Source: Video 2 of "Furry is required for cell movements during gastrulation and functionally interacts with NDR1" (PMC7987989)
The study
The authors lower Fry protein in Xenopus laevis embryos with a translation-blocking antisense morpholino (fry-MO), injected into both dorsal blastomeres at the 4-cell stage, and examine gastrulation in whole embryos, explants and single cells.

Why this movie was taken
To follow superficial cells of the dorsal involuting marginal zone, the region next to the dorsal blastopore lip, in intact live embryos. White spots are nuclei labelled with H2B-eGFP from injected mRNA. Left panel: control; the frame says "Uninjected", but the legend says it received H2B-eGFP mRNA without morpholino. Right panel: H2B-eGFP mRNA plus 15 ng fry-MO. Light-sheet fluorescence microscopy, one frame every 3 min, starting around the beginning of gastrulation (stage 10); the printed clock runs from 0 to about 177 min. No scale bar; the lip is not marked in the frames.

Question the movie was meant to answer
How do superficial dorsal cells move and how are they arranged during gastrulation, with and without fry-MO?

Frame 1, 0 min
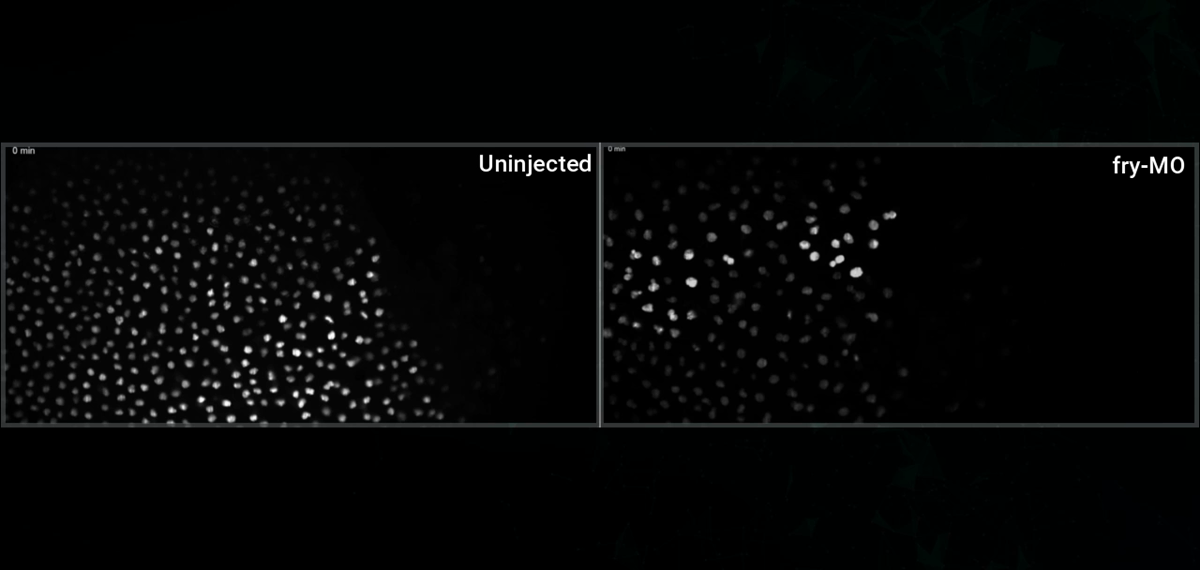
The superficial layer of the dorsal marginal zone is a cohesive epithelium over deep mesoderm, bordering large, yolky vegetal cells. In other studies of Xenopus gastrulation, bottle cells constrict apically to start the blastopore groove. The marginal zone then moves vegetally and rolls over the lip, its superficial cells becoming the archenteron roof, while deep cells migrate and intercalate, narrowing and lengthening the axis. The superficial sheet is partly carried by that deep machinery, so its movement reports on both layers. Fry is a large, conserved scaffold-like protein, linked in other systems to NDR kinases and cell shape; lowering it here tests whether dorsal cells need it to move and stay ordered.

At about stage 10, H2B-eGFP shows the control as a dense, fairly evenly spaced field of nuclei, as expected of a packed epithelium. It gives way to a region with only sparse, faint nuclei, probably yolky vegetal territory, though uneven mRNA inheritance or surface curvature could also dim it. The fry-MO embryo has a similar boundary, but its labelled nuclei are sparser and much more uneven in brightness. That may reflect mosaic mRNA or fewer, larger cells, so it is not yet a morphant defect. Neither embryo shows an identifiable lip, and one frame cannot reveal movement.

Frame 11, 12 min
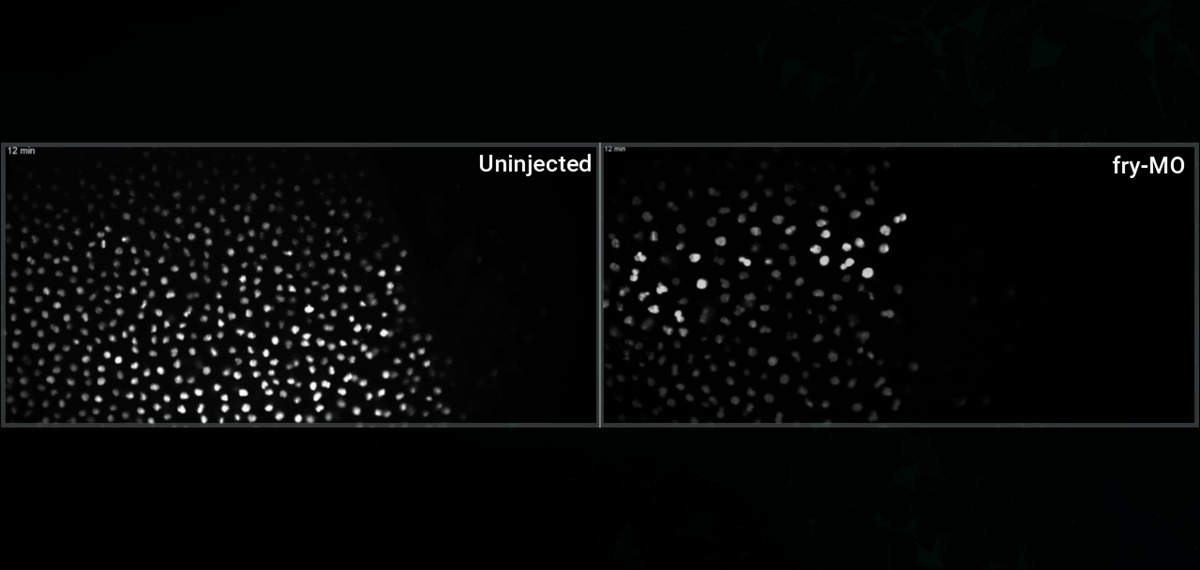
Both superficial sheets now move as units toward the presumed vegetal territory, the direction expected of a marginal zone spreading toward the lip. Interior control nuclei advance about one and two-thirds nuclear spacings in 12 min and mostly keep their neighbours. This fits an epithelium held together by junctions and pulled or pushed as a whole, rather than cells crawling individually. Upper cells outpace lower ones and rear cells slant more along the boundary, a pattern that a small turn of the embryo would also give. Faint nuclei in the vegetal territory move the same way but only about a third as far, so turning or shared vegetal movement cannot account for all of the advance.

The fry-MO sheet also stays coherent, but its nuclei cover only about a third of the control distance. A slower start is possible, though differences in stage, magnification or mounting could explain it this early.

Control cells are still cycling: one compact, bar-like H2B-eGFP plate appears to give way to two separate nuclei, consistent with division. Neither embryo shows clear neighbour exchange or cells disappearing over a lip.

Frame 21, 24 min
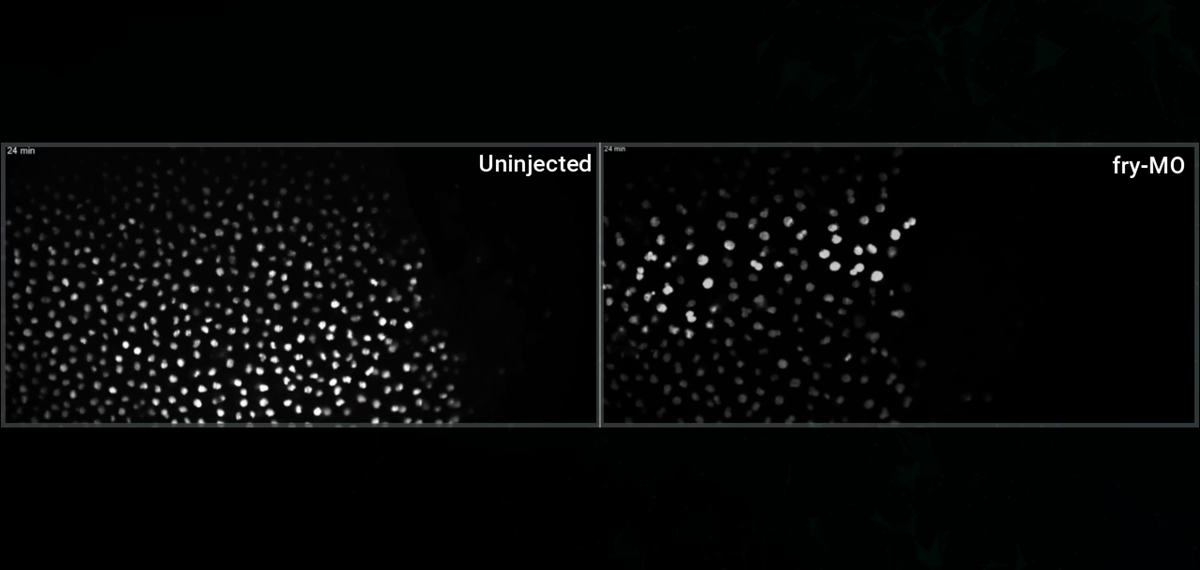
The control superficial sheet is still sliding toward the presumed lip as one tissue. Its interior H2B-eGFP nuclei cover about one and a half nuclear spacings in these 12 min, slightly less than in the first interval, while clusters well inside the sheet keep almost the same internal pattern. Neighbour exchange is therefore not what moves these cells: the epithelium is carried or pulled as a whole, probably by vegetal rotation and deep mesoderm movement beneath it, and by bottle cell contraction ahead. The nuclei nearest the boundary gain less ground than those behind them, so the front of the sheet is already being shortened along its path. Upper cells still lead lower ones, but the slant along the boundary has eased, as it would if an early turn of the embryo had settled.

The fry-MO sheet advances in the same direction and keeps its neighbours too, but covers only about a third of the control distance. A deficit that persists makes a passing mounting shift less likely; weaker driving forces or a developmental delay both remain possible. The morphant cells still move coherently, so reduced Fry has not visibly broken the epithelium apart.

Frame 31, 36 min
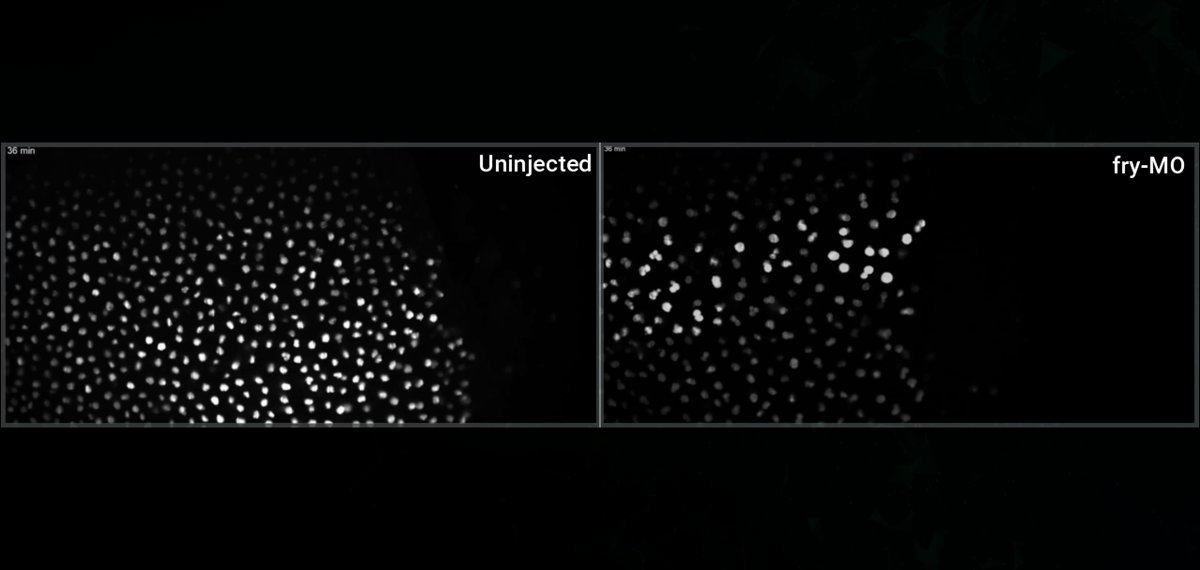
The control sheet keeps its pace toward the presumed lip, its H2B-eGFP nuclei again advancing about one and a half spacings with neighbours mostly retained, and it still shears gently as it goes. Cells farther up along the boundary move somewhat faster than those lower down, while cells nearer the vegetal territory veer slightly more along the boundary than those just behind. A rigid turn of the embryo would not give this combination. Uneven pulling from bottle cells or deep mesoderm is likelier, though surface curvature could contribute. One control cell divides early, its compact nucleus giving two small daughters without visibly disturbing the sheet.

The fry-MO sheet still advances coherently at about two-fifths of the control distance, so the gap has narrowed slightly, if anything. Two faint vegetal nuclei beyond its margin shift broadly the same way, so some of this movement may be whole-embryo drift or shared vegetal movement. Neither sheet visibly loses cells over a lip.

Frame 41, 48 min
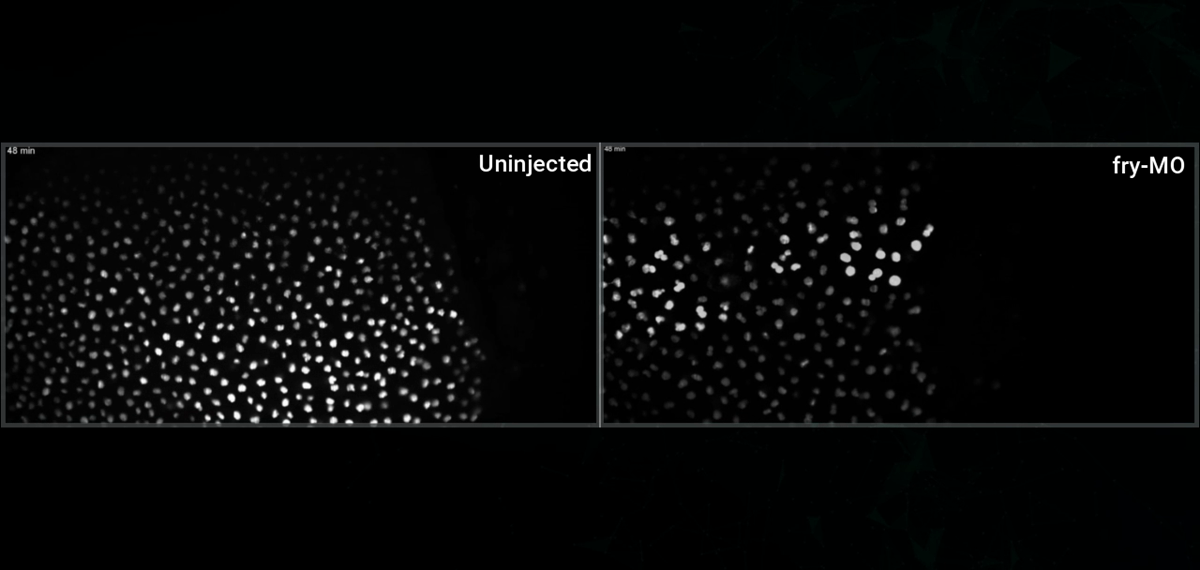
The control sheet is still being carried toward the presumed lip, with interior nuclei advancing about one to one-and-a-half spacings at a steady pace and neighbours largely kept. The shear persists, with upper cells outpacing lower ones. Its lower margin advances less than the cells behind it, so cells there may be crowding or tilting over a curved edge. That could precede rolling inward, but involution itself is not visible.

The control epithelium divides without breaking formation. Three bar-like metaphase plates lying across the direction of travel split into daughter pairs separating roughly along it. In other epithelia tension can orient spindles this way, but three cells cannot show that here.

The fry-MO sheet remains coherent and advances at about two-fifths of the control distance, so the deficit holds. Its two faint vegetal nuclei move less than the marginal cells, so shared drift explains only part of that advance. Morphant cells are entering mitosis too: one large bright nucleus elongates and loses its outline at about 39 min, leaving a compact core while H2B-eGFP spreads through a cell-shaped area around it, as expected when the nuclear envelope breaks down. A neighbour already looks the same, and a third nucleus condenses into a bar by 45 min.

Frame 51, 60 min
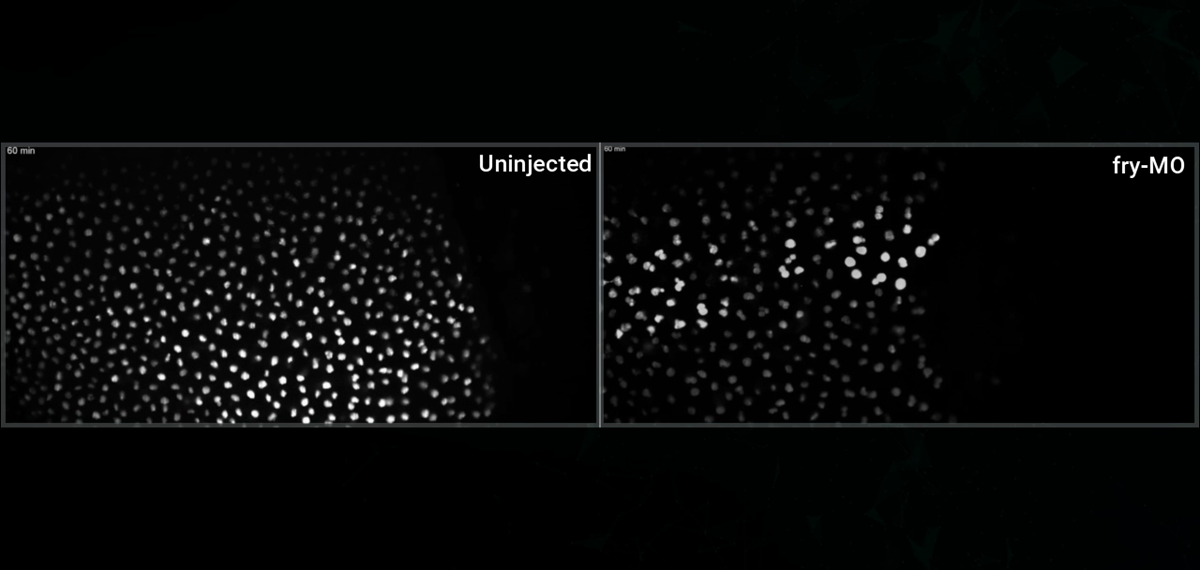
The control epithelium keeps compressing toward its leading margin as it is carried vegetally. Interior H2B-eGFP nuclei advance steadily by about one and a third spacings, keeping most neighbours, but the lower front-row nuclei cover only about two-thirds of that and stay dimmer. The cells could be crowding against slower vegetal tissue, narrowing or tilting as they approach the lip. Foreshortening on a curved surface would look similar, and no nucleus clearly disappears inward. Upper front cells still outpace lower ones, so pulling along the margin probably remains uneven.

The fry-MO sheet falls further behind: marginal nuclei advance only about a quarter of the control interior distance, slipping slightly along the boundary, while the rear nuclei barely move. Its bright cells largely keep their arrangement, so failure of cohesion still does not explain the deficit. Division is not blocked either: two neighbouring bright cells in which H2B-eGFP had spread through the cell form chromosome bars by about 54 min and resolve into daughter pairs by 60 min, and a third plate nearby splits at about 57 min. Weaker driving from deep or vegetal tissue would fit, and so would delayed development; surface nuclei alone cannot separate them.

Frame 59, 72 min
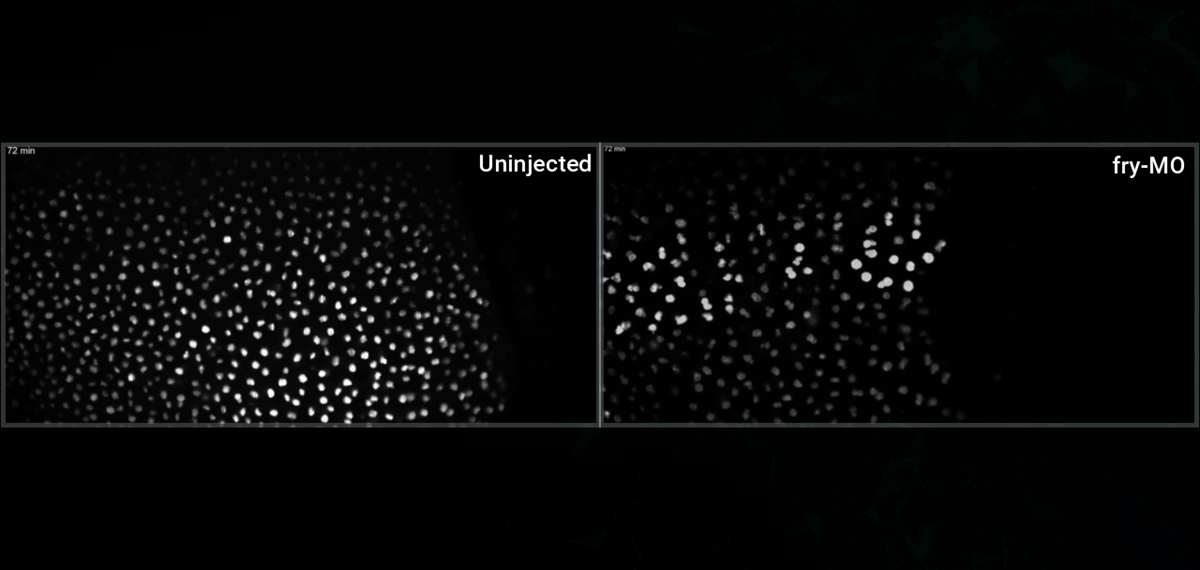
The control epithelium is still being carried vegetally at a steady pace, with no sign of a burst or stall. Interior H2B-eGFP nuclei advance a little over one spacing, possibly slightly less than before, while mostly keeping their neighbours. Upper interior cells move about a quarter farther than lower ones, so the shear persists. Front-row nuclei gain less ground and more of them fade, which fits crowding or tilting toward the lip, though curvature could do the same and no cell is seen entering. A few blurred nuclei, perhaps in deep cells just underneath, travel in step with sharp superficial neighbours. If they are deep, the two layers are moving together here.

The fry-MO sheet creeps forward coherently at roughly a third of the control distance. Its front nuclei slip down the boundary while rear ones drift slightly the opposite way, so a small turn of the embryo probably explains part of last interval's slip along the boundary. The slow advance remains, still compatible with weaker driving or delay.

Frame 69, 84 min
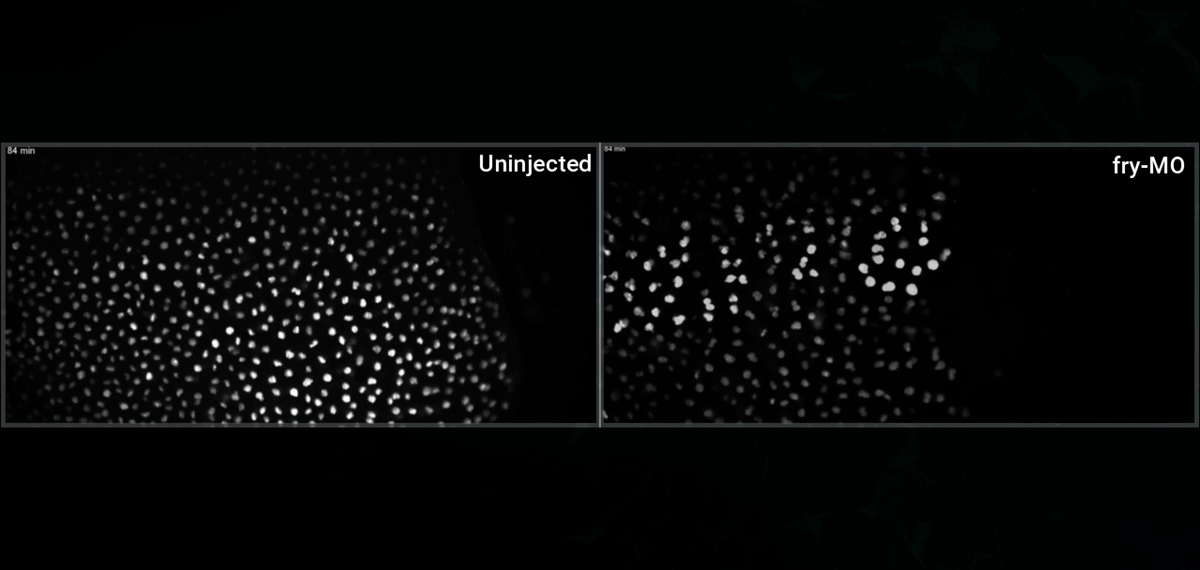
Two tissues now converge on the control margin. The epithelium keeps flowing vegetally at an even rate, interior H2B-eGFP nuclei advancing about one and a third spacings with neighbours kept, while faint vegetal nuclei just beyond the edge, which had drifted the same way, stop and begin to move back toward it. Opposite movements on the two sides cannot come from a turn of the embryo, so this edge, now sharp along its length, is probably the blastopore lip, with vegetal cells starting to be drawn in. In other work the vegetal epithelium bends inward at its periphery as the archenteron forms (PMC5589415). The edge itself gains about two-fifths of the interior distance, so marginal cells are crowding, tilting or turning under there. One interior nucleus sharpens into a thin, oblique bar, probably chromosomes lining up for division; its neighbours stay in place.

The fry-MO sheet keeps its arrangement but gains only about a quarter of the control distance at its front, while its rear barely moves. Vegetal nuclei beyond its margin hold their distance from the midline of the gap and do not turn back toward the sheet, and no comparable sharp edge has formed. Weak pulling from ahead would fit, though delayed development would too.

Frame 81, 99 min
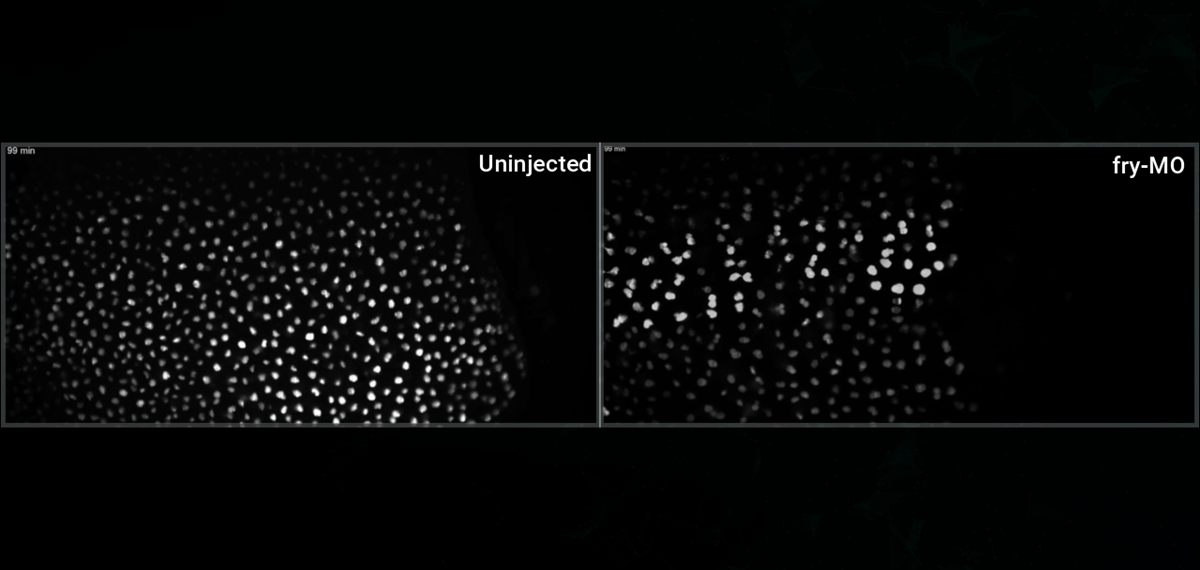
The control sheet and the vegetal territory keep closing on each other, and vegetal cells now begin to disappear at the edge between them. Faint vegetal nuclei move back toward the sheet by about half to one nuclear spacing in these 15 min, and the nearest fade in the dark groove just ahead of the edge. The epithelium meanwhile flows the other way by about one and two-thirds spacings, while the edge gains only about a quarter of that. Control nuclei within about one spacing of the edge vanish from view far more often than interior ones. Movement from both sides into one line fits internalization at a blastopore lip and is hard to explain by rotation or curvature; the cells cannot be seen inside, so how each one turns remains a guess.

Division still proceeds within the moving sheet: an oblique, bar-like chromosome plate splits into two nuclei across the plate's long axis around 93 min, while its neighbours hold their arrangement.

The fry-MO front advances only about a third of the control interior distance and its rear barely moves. Its vegetal nuclei stay visible and do not return toward the sheet. That favours weak drive, or a lip that has not yet formed, over loss of cohesion.

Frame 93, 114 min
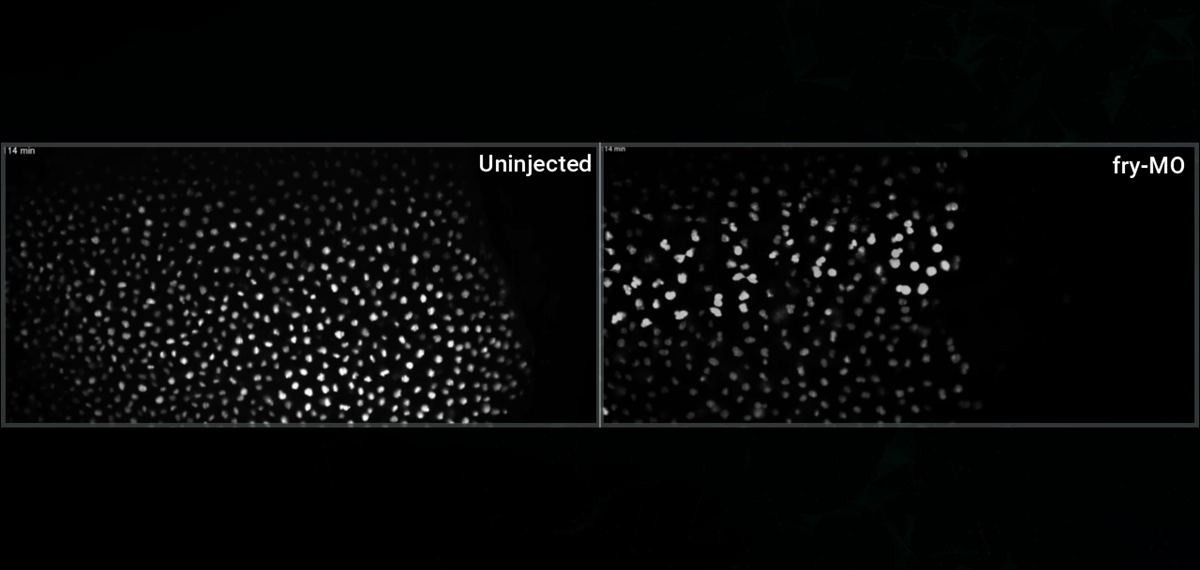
The control sheet keeps flowing vegetally, possibly a little faster late in the interval, while cells go out of view at its edge from both sides. Interior H2B-eGFP nuclei advance about one and three-quarter to two spacings, keeping most neighbours, but the edge gains only about a quarter of that. Several more vegetal nuclei complete their return and vanish just ahead of the edge by about 111 min, and front-row nuclei of the sheet continue to be lost there. The edge is therefore behaving as a blastopore lip, although the cells' paths inside are hidden. One upper-margin nucleus brightens and then fades within about 9 min, which could be a cell passing out of view or one condensing its chromosomes. Inside the sheet, a large round nucleus compacts into an oblique bar by about 111 min, probably metaphase, while its neighbours stay in place.

The fry-MO sheet creeps on coherently. Its middle gains roughly a quarter of the control distance, its front somewhat less and its rear almost nothing, so cells just behind the front may be crowding slightly while the rear is stretched. Its vegetal nuclei remain in place beyond the margin. That would suit delayed as well as weakened internalization.

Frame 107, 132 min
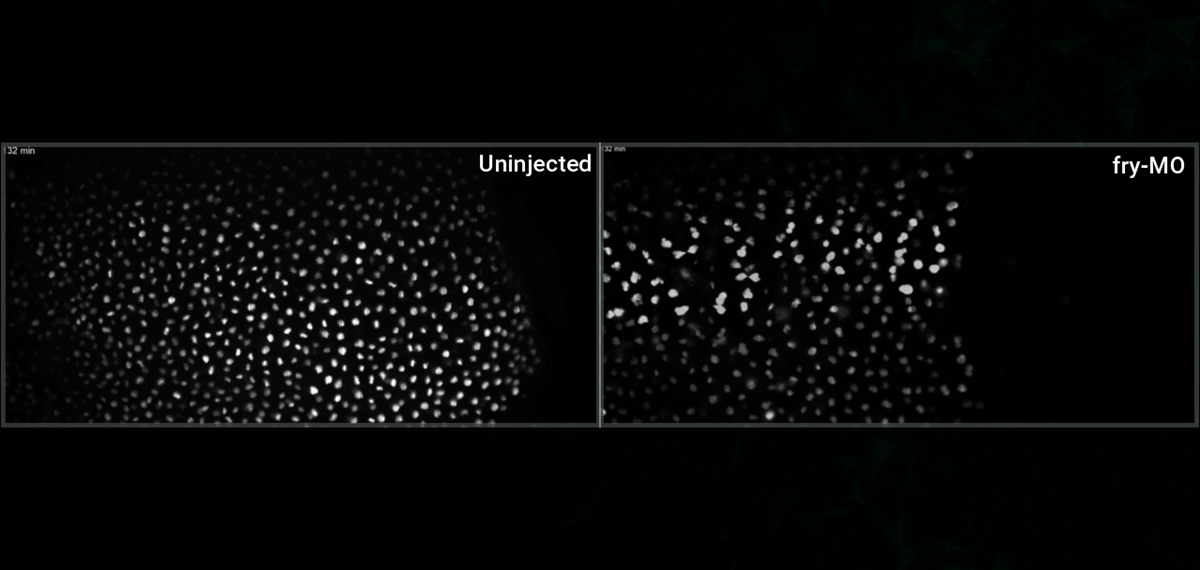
The control epithelium changes how it deforms as it reaches the lip. Interior H2B-eGFP nuclei advance about two to two and a third spacings in these 18 min, but the front of the sheet has stopped shortening along its path and instead narrows along the boundary by about 4% per 12 min, while the cells just behind lengthen along the flow by about 5%. Narrowing in one direction with lengthening in the other is what convergence and extension would do, probably imposed by deep mesoderm, though small rearrangements or cell shape change in the sheet itself could contribute. The edge now gains over a third of the interior distance. The last 3 min step is short, with some rear nuclei slipping back, so a brief shift of the embryo is possible.

Cell division continues within the moving control sheet. The oblique metaphase plate loses its bar shape after about 117 min, probably because it divided, and two neighbouring nuclei become bar-like plates by 129 min without breaking the surrounding pattern.

The fry-MO sheet has slowed to a creep: its front gains less than a tenth of the control distance and its middle no more than about a quarter. Its front shows almost none of the narrowing seen in the control, and its bright clusters broadly persist, so weak or late drive still fits better than lost cohesion.

